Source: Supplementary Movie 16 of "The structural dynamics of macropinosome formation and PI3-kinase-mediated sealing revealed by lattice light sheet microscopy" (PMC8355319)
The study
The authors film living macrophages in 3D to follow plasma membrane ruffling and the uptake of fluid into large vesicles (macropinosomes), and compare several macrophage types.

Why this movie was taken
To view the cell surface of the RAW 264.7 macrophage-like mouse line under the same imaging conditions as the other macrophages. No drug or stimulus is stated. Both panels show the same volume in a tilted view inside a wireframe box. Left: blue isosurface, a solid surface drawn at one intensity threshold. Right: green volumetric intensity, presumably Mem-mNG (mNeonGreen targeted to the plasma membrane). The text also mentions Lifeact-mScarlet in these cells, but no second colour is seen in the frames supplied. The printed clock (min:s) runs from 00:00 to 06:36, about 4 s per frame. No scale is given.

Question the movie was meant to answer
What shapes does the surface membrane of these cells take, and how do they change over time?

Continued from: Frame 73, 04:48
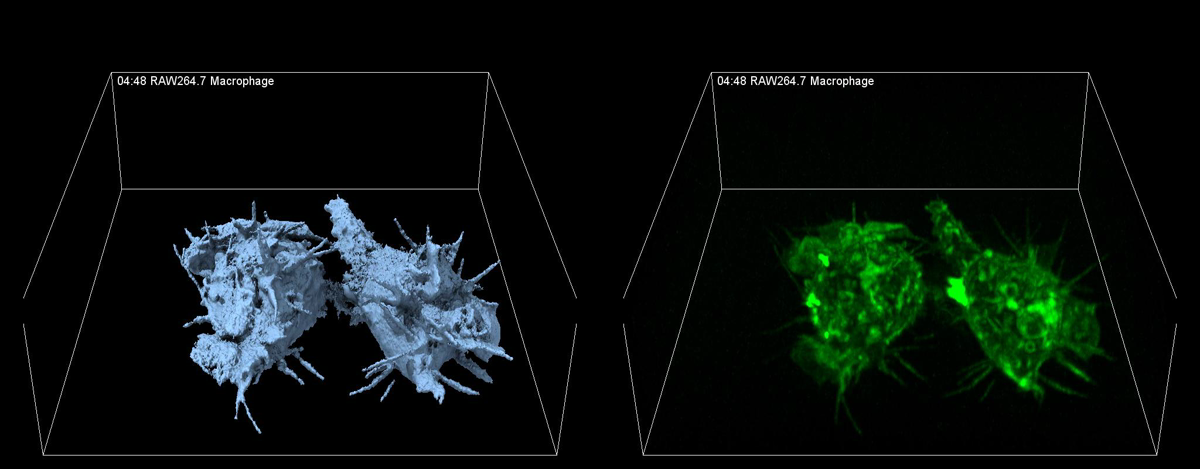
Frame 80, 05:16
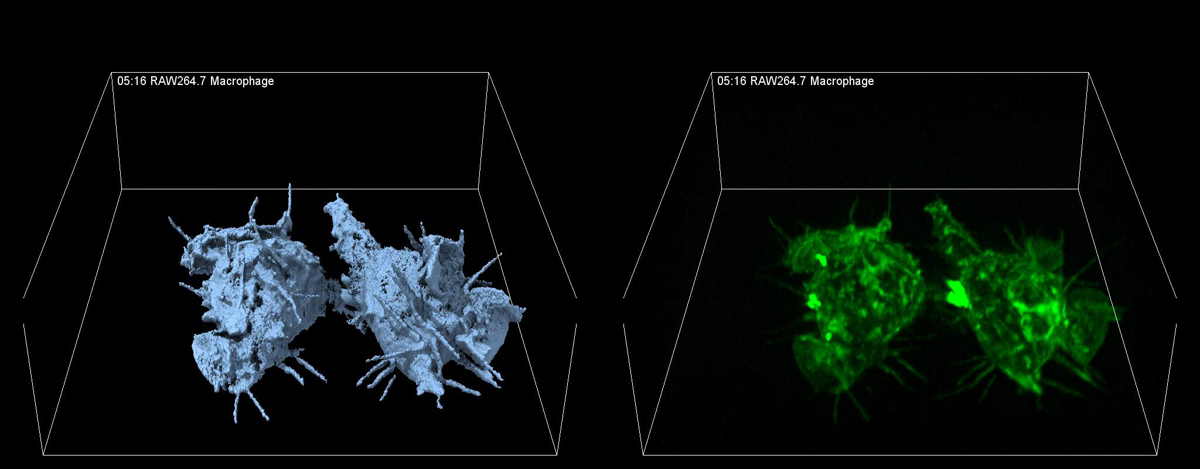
The neighbour builds sheets and struts side by side, so its ruffled region changes form without visibly sealing a cup. Its looped upper fold opens after 04:56 into an upright veil between two spikes by 05:04, then curves into an open trough. This supports the tent-pole reading: branched actin probably spreads the membrane while bundled struts hold its corners. The outer pocket also unfurls into a broad, thin sheet with weak membrane signal by 05:04, and its edge begins to fold by 05:16.

Between them, the flap that faced the gap gives way to several long, nearly parallel rods lying across the body, perhaps as the veil retreats from surviving bundles. Beneath these rods the dark-centred membrane ring keeps its place and width and is at its clearest from 04:56 to 05:16. Its constancy while the surface turns over favours an internal vesicle, most likely a macropinosome, over a fold or an open cup, although no fluid marker confirms it.

The spiky cell draws its last filopodia back from the gap by about 05:00 and shortens its upper-margin sheet from about 04:56, while a filopodium at the sheet's end lengthens after 05:04. Its far-tip lobe rounds into a flap beside the two filopodia, whose bases move apart.

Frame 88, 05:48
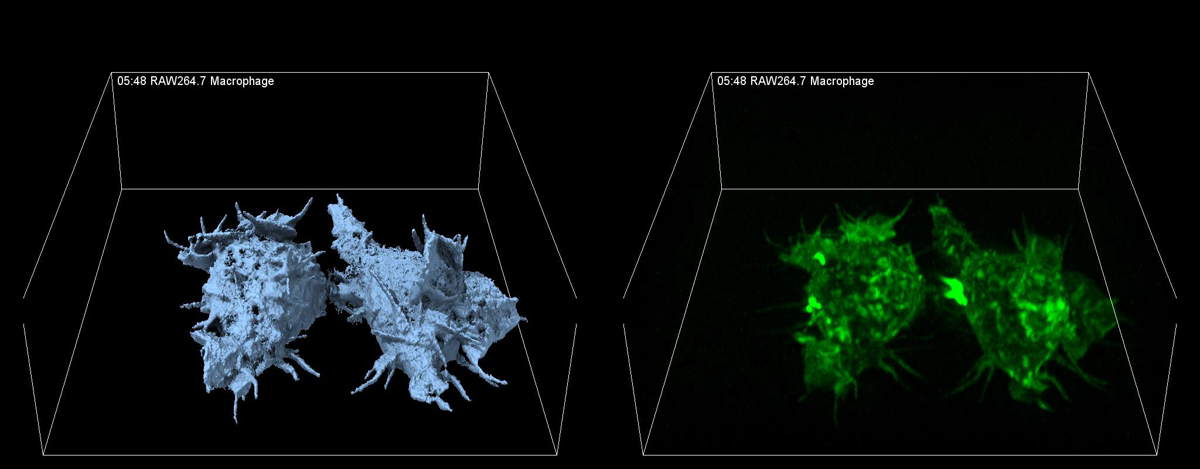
The spiky macrophage clears long protrusions from its upper surface while rebuilding its margin, so the two regions remodel independently. The filopodia lying across its body shorten from about 05:20. Some briefly look forked or joined at 05:32–05:36, and only short spikes remain by 05:48, probably through tip disassembly and retrograde actin flow. At the upper margin, by contrast, short filopodia multiply from 05:28 and a curved shelf forms beneath them by 05:44. Its membrane ribs fan out by 05:48, again resembling a tent-pole ruffle.

The same cell's far-tip flap turns angular, then crumples against the body by 05:48, with no visible sealing. Two filopodia beside it first share a widening web, then bend, and one shortens.

The neighbour keeps its upright veil between corner spikes, but its thin outer sheet draws in, and the parallel rods partly give way to folded sheets. Its large dark-centred membrane ring outlasts this turnover, holding its width through 05:48 beside a persistent bright membrane patch. An open hollow would be expected to change with the sheets that bound it, so the ring still looks like an internal vesicle; it neither clearly shrinks nor travels inward, and fluid content remains untested.

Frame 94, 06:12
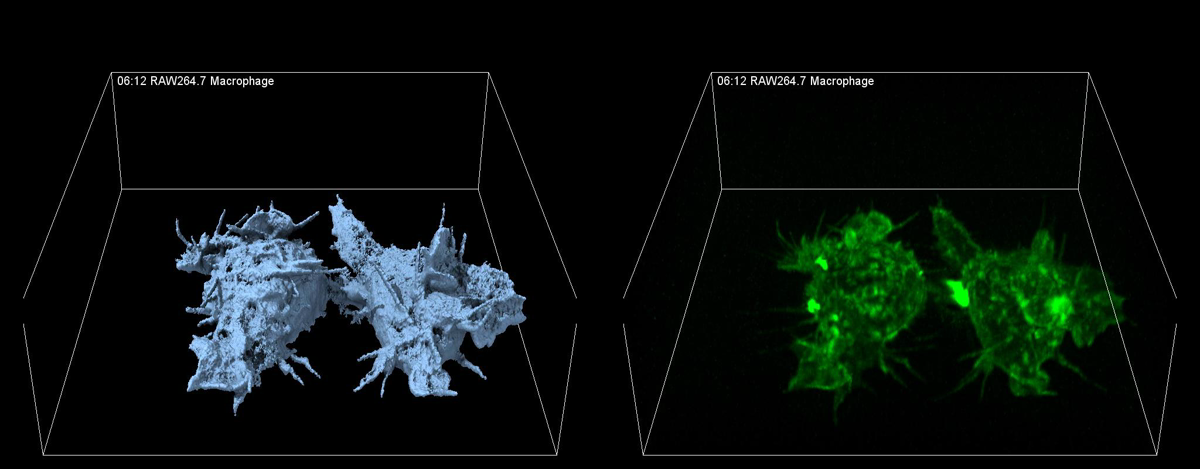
The neighbour converts struts into sheets, the reverse of the veil retreat seen earlier. At its lower margin, two projections form an open loop by about 06:00. The gap fills by 06:04, leaving a blunt flap, probably as branched actin spreads membrane between bundles, although folding could also close the gap. Filopodia on its outer side likewise give way to a folded flap by about 05:56, pierced by a small hole that closes by 06:04, and the long rod across its body tilts and shortens. Its upright veil narrows as the lip beneath broadens, yet the hollow stays open. The large membrane ring keeps most of its outline to about 06:00, then shows mainly as a lower arc beside a brightening patch; converging folds may overlie it, or the vesicle may be changing.

The spiky macrophage rebuilds its crumpled far-tip flap into a broad, angular sheet by 06:04, and its upper-margin shelf curls into a rounded hood by 06:12. Filopodia return to its upper surface, so the clearing at 05:48 was temporary; one reaches toward the neighbour by 05:56, then partly withdraws. Neither cell visibly seals a cup.

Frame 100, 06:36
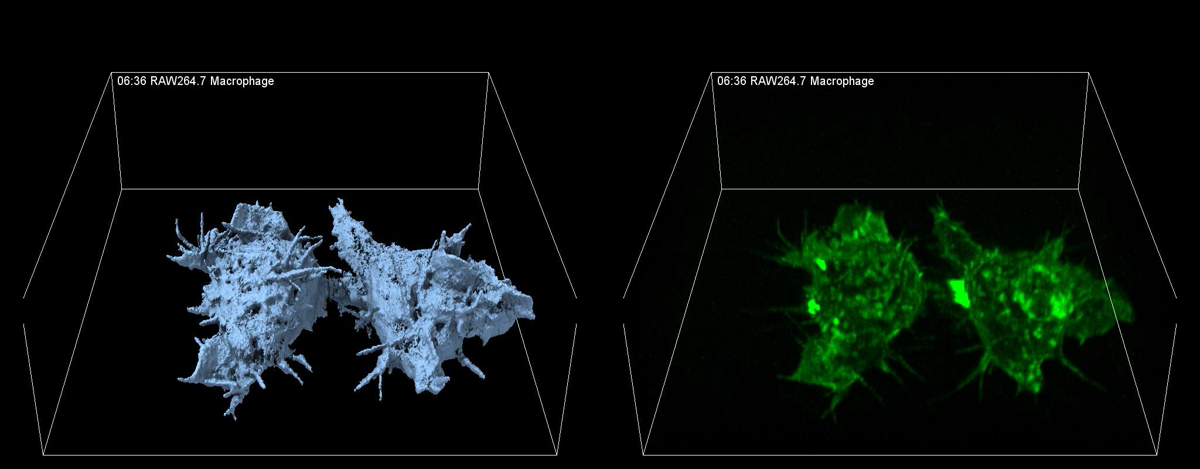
The neighbour swaps one ruffle for another rather than simply folding down. Its upright veil shrinks from about 06:16 and by 06:32 is a small web between two spikes, while the lip in front of it rises and spreads into a broad, smooth wall. Branched actin is probably lost from one sheet and added in the next. The long rod across its body disappears into the surface by 06:32, and the cell's outer tip pushes farther out. In the same region, dark-centred membrane outlines are clear from 06:24, one of them about where the large ring had been. They fit macropinosomes beneath the ruffles, but their outlines are incomplete, so continuity with that ring is uncertain and hollows bounded by the new wall could look alike.

The spiky macrophage opens its upper-margin hood into an angular, flat-edged sheet by 06:28, probably through renewed branched-actin growth. Filopodia on its upper surface lift and fan apart from 06:24, and one extends into the gap; contact is unproven. Ruffling continues to the last distinct image, at 06:32, without any stated stimulus; the final frame repeats it.

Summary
Both macrophages continually rebuild their surfaces while their bodies stay largely in place, although the neighbour spreads outward at its ruffling end. Actin, not imaged here, probably drives this: branched networks spread veils, and bundles form filopodia and stiffen ruffle edges.

The spiky cell works mainly at its margins. Its far tip raises a cup by 01:16, folds and reopens it by 02:48, loses it by 03:24, then rebuilds a broad sheet by 06:04. Its corner lobe is pulled in by 02:00, and the nearby upper margin later forms crowns, shelves and hoods. The neighbour keeps ruffling near one end: a tent-pole-like ruffle collapses by 00:48, its surviving back edge becomes a shelf with new walls and hollows by 01:40, a hollow is exposed at 03:52 and covered by 04:04, and struts and sheets interconvert to the end.

Most open hollows reopen, flatten or fold without visible sealing. However, some membrane rings in the neighbour persist while the surface above turns over. The best macropinosome candidate appears beside the covered hollow at about 03:56 and is clear from 04:32 to 06:00, about a quarter of the body's width. Its closure and fluid content are not shown.

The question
The surface forms filopodia, thin sheets, veils held between struts, curved ruffles and open cups. Filopodia and sheets coexist at 00:00, the far-tip cup shows clearly at 01:40, a ribbed crown at 03:24, shelves and a curved pocket at 04:48, and broad angular sheets at 06:32. These shapes interconvert within roughly 4–20 s, although some hollows last longer, and collapse is often followed by regrowth nearby. Filopodia can also swing, zip together and separate again, as at the far tip from 03:40 to 04:40.

The movie answers the question clearly for surface shape and its changes, but only partly for macropinocytosis: persistent rings suggest internal vesicles, but cup closure and fluid entry are not shown. Two cells without a scale cannot give sizes or typical rates, or a comparison with other macrophages.

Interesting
First, ruffling recurs at the same sites, especially the spiky cell's far tip (01:16, 02:48, 06:04). Local signalling may outlast each ruffle. The recurrence is clear; the mechanism is a guess. Imaging PI3-kinase lipid and Rac reporters, then inhibiting either pathway, would test it.

Second, the neighbour's large membrane ring holds its place and width for about 90 s while sheets and rods turn over above it. I am fairly sure it is not one of those open folds, less sure that it is a macropinosome, and unsure how it formed. A fluid dye, with cross-sections through the ring, would show whether it is sealed and filled.

Third, very bright membrane patches stay in place on both cells from the start to 06:32: a large one on the neighbour's side facing the other cell, and smaller ones along the spiky cell's opposite side. Because both cells have them and only one lies at the gap, a special cell–cell contact is not needed to explain them. They could be stacked membrane, vesicle clusters, adhesion sites or attached material. Photobleaching would test membrane exchange; fluid dye, adhesion markers and electron microscopy could identify them.

